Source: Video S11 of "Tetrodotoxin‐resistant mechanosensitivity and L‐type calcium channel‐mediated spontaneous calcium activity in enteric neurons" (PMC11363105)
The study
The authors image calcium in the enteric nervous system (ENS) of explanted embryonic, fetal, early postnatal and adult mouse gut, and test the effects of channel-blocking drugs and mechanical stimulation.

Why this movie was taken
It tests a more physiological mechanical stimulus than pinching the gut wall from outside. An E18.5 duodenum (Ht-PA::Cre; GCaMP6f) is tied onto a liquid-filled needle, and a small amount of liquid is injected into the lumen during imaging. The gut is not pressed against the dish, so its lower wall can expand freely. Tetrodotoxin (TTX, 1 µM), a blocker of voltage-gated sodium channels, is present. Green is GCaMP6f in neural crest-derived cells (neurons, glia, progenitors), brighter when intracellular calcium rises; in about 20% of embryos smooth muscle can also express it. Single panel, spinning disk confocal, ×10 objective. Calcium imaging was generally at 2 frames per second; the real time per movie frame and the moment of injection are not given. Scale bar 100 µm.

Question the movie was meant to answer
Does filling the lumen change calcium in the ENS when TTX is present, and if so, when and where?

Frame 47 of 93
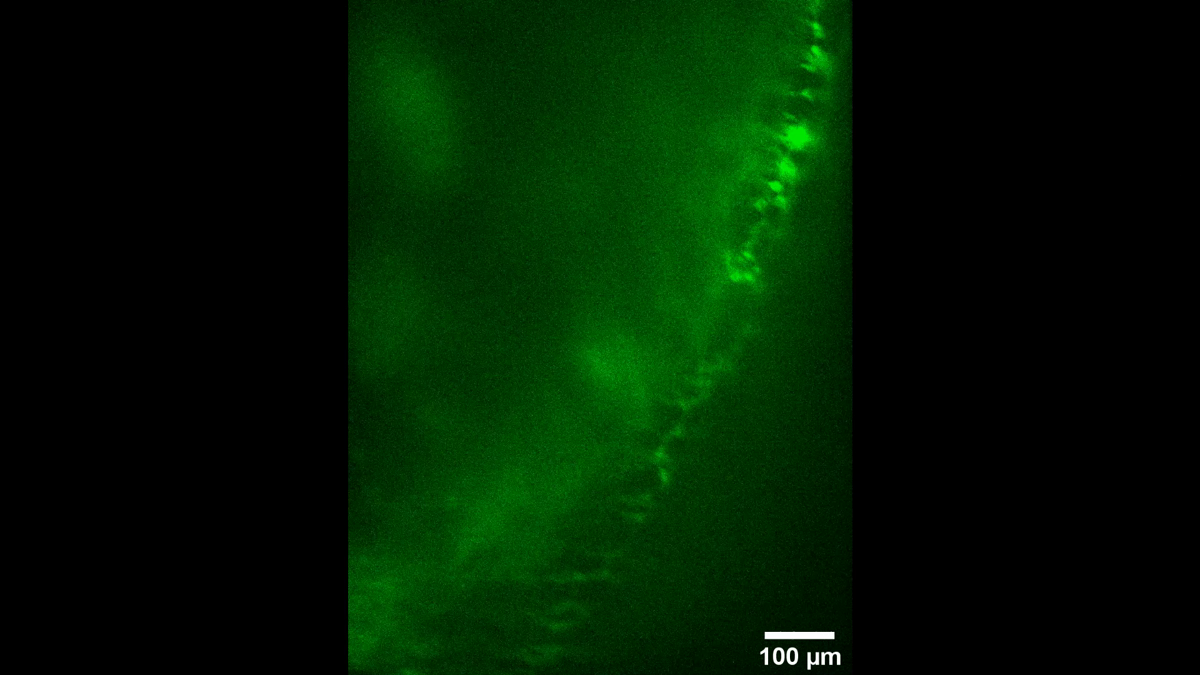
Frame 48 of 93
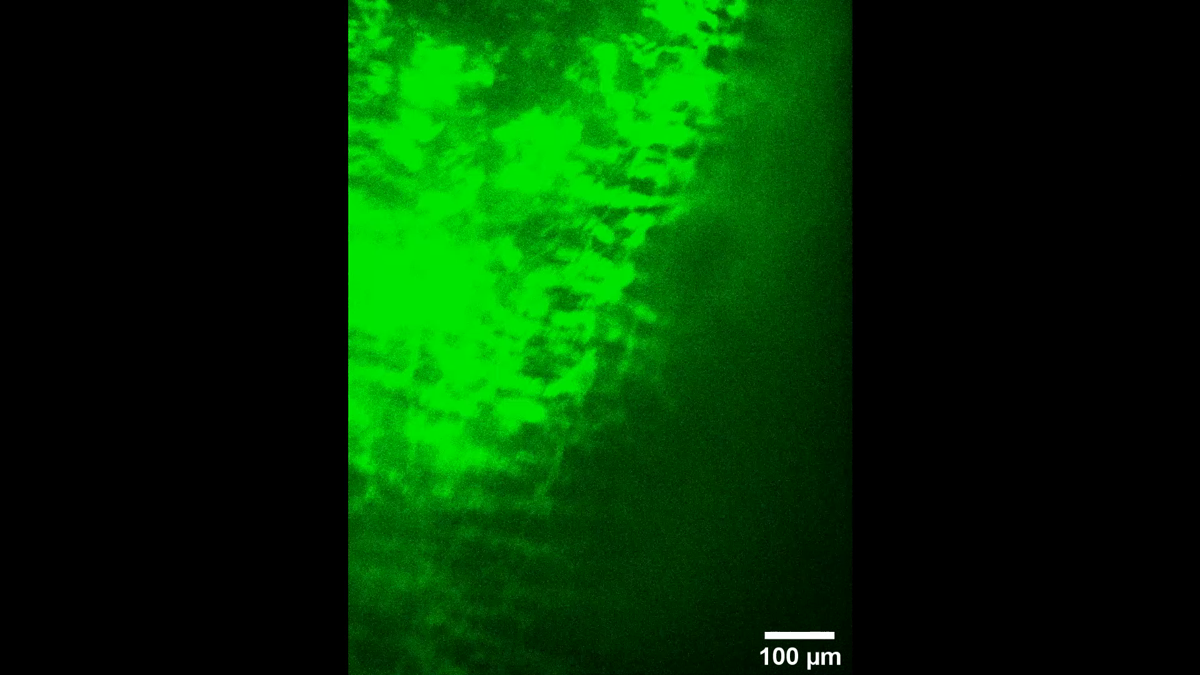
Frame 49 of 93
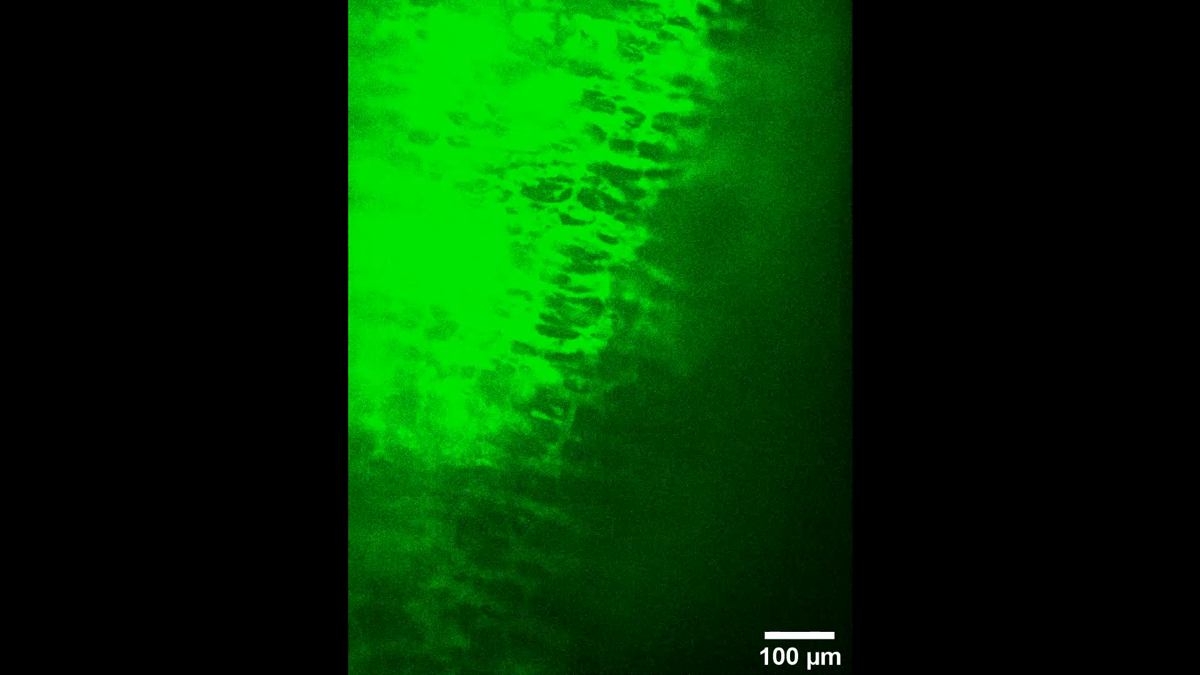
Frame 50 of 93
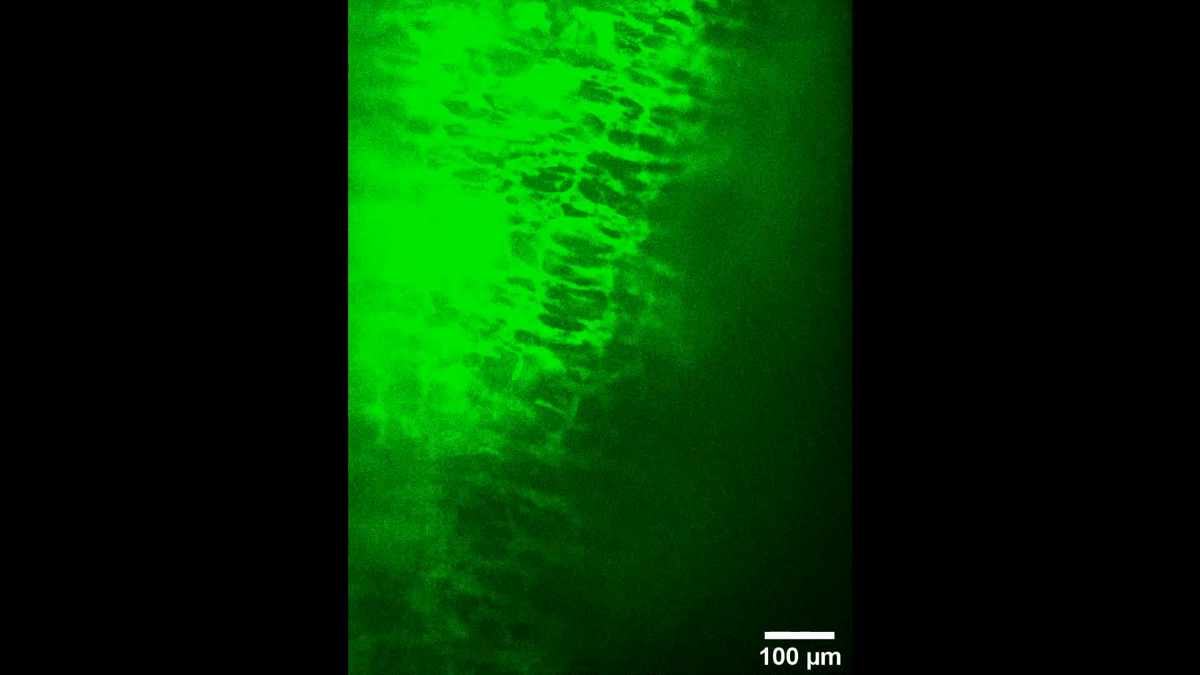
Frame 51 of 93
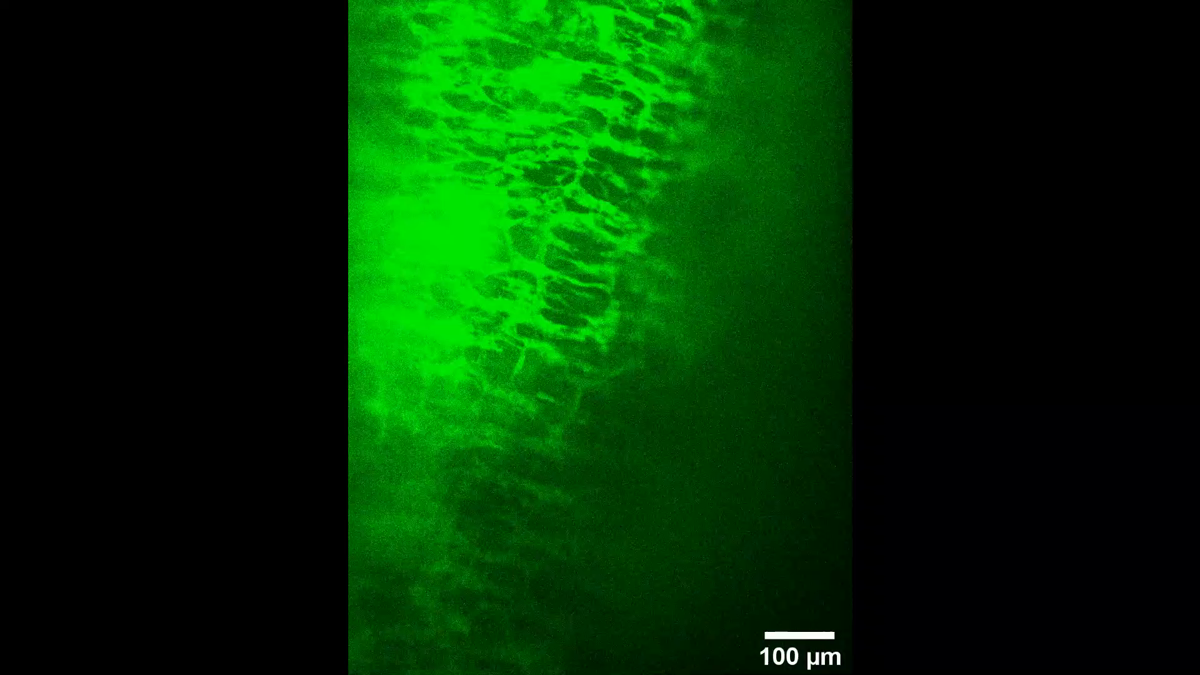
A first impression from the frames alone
Large calcium rise in TTX at filling, limited to one region by a border that moves with the tissue. Seen: one frame after the wall bulges, nearly all upper ganglia are bright to off-scale, while the lower mesh, partly resolved from frame 49, stays dim. The border shifts with the tissue and does not advance through it at frames 49-51. Known: TTX should block most spikes that would carry activity along the gut. Inference: cells respond locally, with a threshold set by strain or sensitivity, so the border may mark where stretch falls below that threshold. Defocus of the lower plexus could exaggerate the contrast. The lit area runs out of the field, so its full extent is unknown.

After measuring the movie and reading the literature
Gut filling lights one region of nerves strongly
When a fetal mouse gut is suddenly inflated with nerve spikes blocked, one stretch of its nerve network brightens strongly and the next stretch little or not at all, but on one side a weaker, slightly later brightening goes past the edge, so the edge is not shown to mark a stretch threshold.

What cannot be tested comes first. A stretch threshold needs the strain on both sides of the edge, a before-picture of the quiet side, and more than one filling. This movie gives none. Frames 47 and 48 do not register, the filling is single, and the quiet side was mostly out of view.

That last point corrects the first reader. During filling the gut slid about 320 um along its length: 9 of 9 pre-filling patches map in order to positions about 215 pixels higher, well above mirrored nulls (checks agree). The edge falls near the bottom of the earlier view, so nearly all the plexus seen before filling responded.

The regional response itself is real. With tissue tracked and compared with its own recovered level, 56 of 56 upper tiles exceed 1.2 at frame 49, 13 of 16 in the band holding the edge, 1 of 10 just below, and 0 of 16 further down; a quiet frame gives 0 of 98. The dim mesh is resolved at frames 49-57, so blur does not explain it. One spot in it flashes clearly at frames 84-87.

The claim that the edge does not move holds only in the middle and right of the plexus. On the left, below the edge, signal reaches 1.3-1.5 and peaks one or two frames later than tissue above. Gaps there brighten too, so part may be out-of-plane light, but light from fading tissue should fall rather than rise. A limited spread that does not need sodium spikes is therefore a serious rival. The paper also notes that adult colon responded in TTX to a pinch millimetres away.

Other movies give partial support. In S10, the nicardipine and 2-APB clips each show one lit side beside one near baseline; in nicardipine the second side was raised at first and returned later. The S10 TTX clip and S8 are by eye only, and S9 shows no clear edge. At frame 47 the upper tissue bulged out of focus while lower-right bands stayed sharp, which fits stronger deformation of the responding region but measures no strain.

The paper reports the calcium rise to inflation in TTX (text; Figure 4m), not the edge. Nearest known work shows distension raising calcium in most adult colonic neurons and recruitment with stronger deformation. What is left is one fetal example of a steep edge with a late fringe: a new case of a known kind. Graded filling in a wider field, with surface markers and the quiet zone imaged beforehand, would decide.

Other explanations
(a) TTX-resistant spread from the strongly deformed region (chemical, glial or junctional), about 30%. For: the fringe at x 380-410 peaks 1-2 frames later with distance; the paper reports adult responses in TTX to a pinch a few millimetres away and loss of the pinch response in low calcium. Against: no such delay at x 480-520. The TTX pinch clip seems to grow over frames 133-139, but focus and position recover then.
(b) Focus change or out-of-plane glow producing the late fringe: about 10% as the main account. For: the fringe is diffuse and on the side where upper tissue is unresolved; gaps brighten as much as network. Against: glow from fading tissue should fall, not rise, from 49 to 51. Defocus of the dim mesh itself does not explain its dimness.
(c) Regional difference in sensitivity or expression: about 10%. One clear flashing spot shows the dim zone is not wholly silent, but it was never challenged separately.
(d) Muscle contraction shaping the strain: compatible with the main account and with the steep change of sideways movement over rows 350-470 (about 21 to 4 px at frame 49). The paper saw contraction in 7 of 10 pinched guts. Not tested here.

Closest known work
Nearest: PMC9991307 (opened; a conference abstract): luminal distension raises calcium in over 85% of myenteric neurons of mouse colon, reduced by gadolinium and paxilline. Same stimulus and readout; differs in adult colon, no TTX mentioned, no spatial limit. PMC11363105 (source, opened): same response, no border. PMC3388088 (opened, passages): stronger deformation of single mouse ganglia recruits more neurons, suggesting low and high thresholds; survives low-calcium block. PMC4569744 (opened, passages): mechanically probed cultured neurons; local TTX stops spikes reaching the soma. PMC4639702 seen in search, not opened. Five searches found no description of the edge of an inflation response in TTX. Left as new: one fetal example of a steep edge with a weak late fringe on one side.

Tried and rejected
'The border never advances': my first version said so from x 440-590 only; rejected at the left margin after a check. Defocus of the dim mesh as the cause of its dimness: rejected for 49-57. Same image position before filling as baseline: rejected because the gut slid. 'Two local flashes prove the dim zone is responsive': reduced to one clear spot, since drift alone gives up to about 45 grey levels. Failed or dropped measures: plexus-edge finder, first affine search with no output, baseline from frames 75-92 without alignment (replaced), registration of the S10 TTX and S8 clips (0.15-0.5, shift at search limit). No real speeds are given because the movie has no clock.

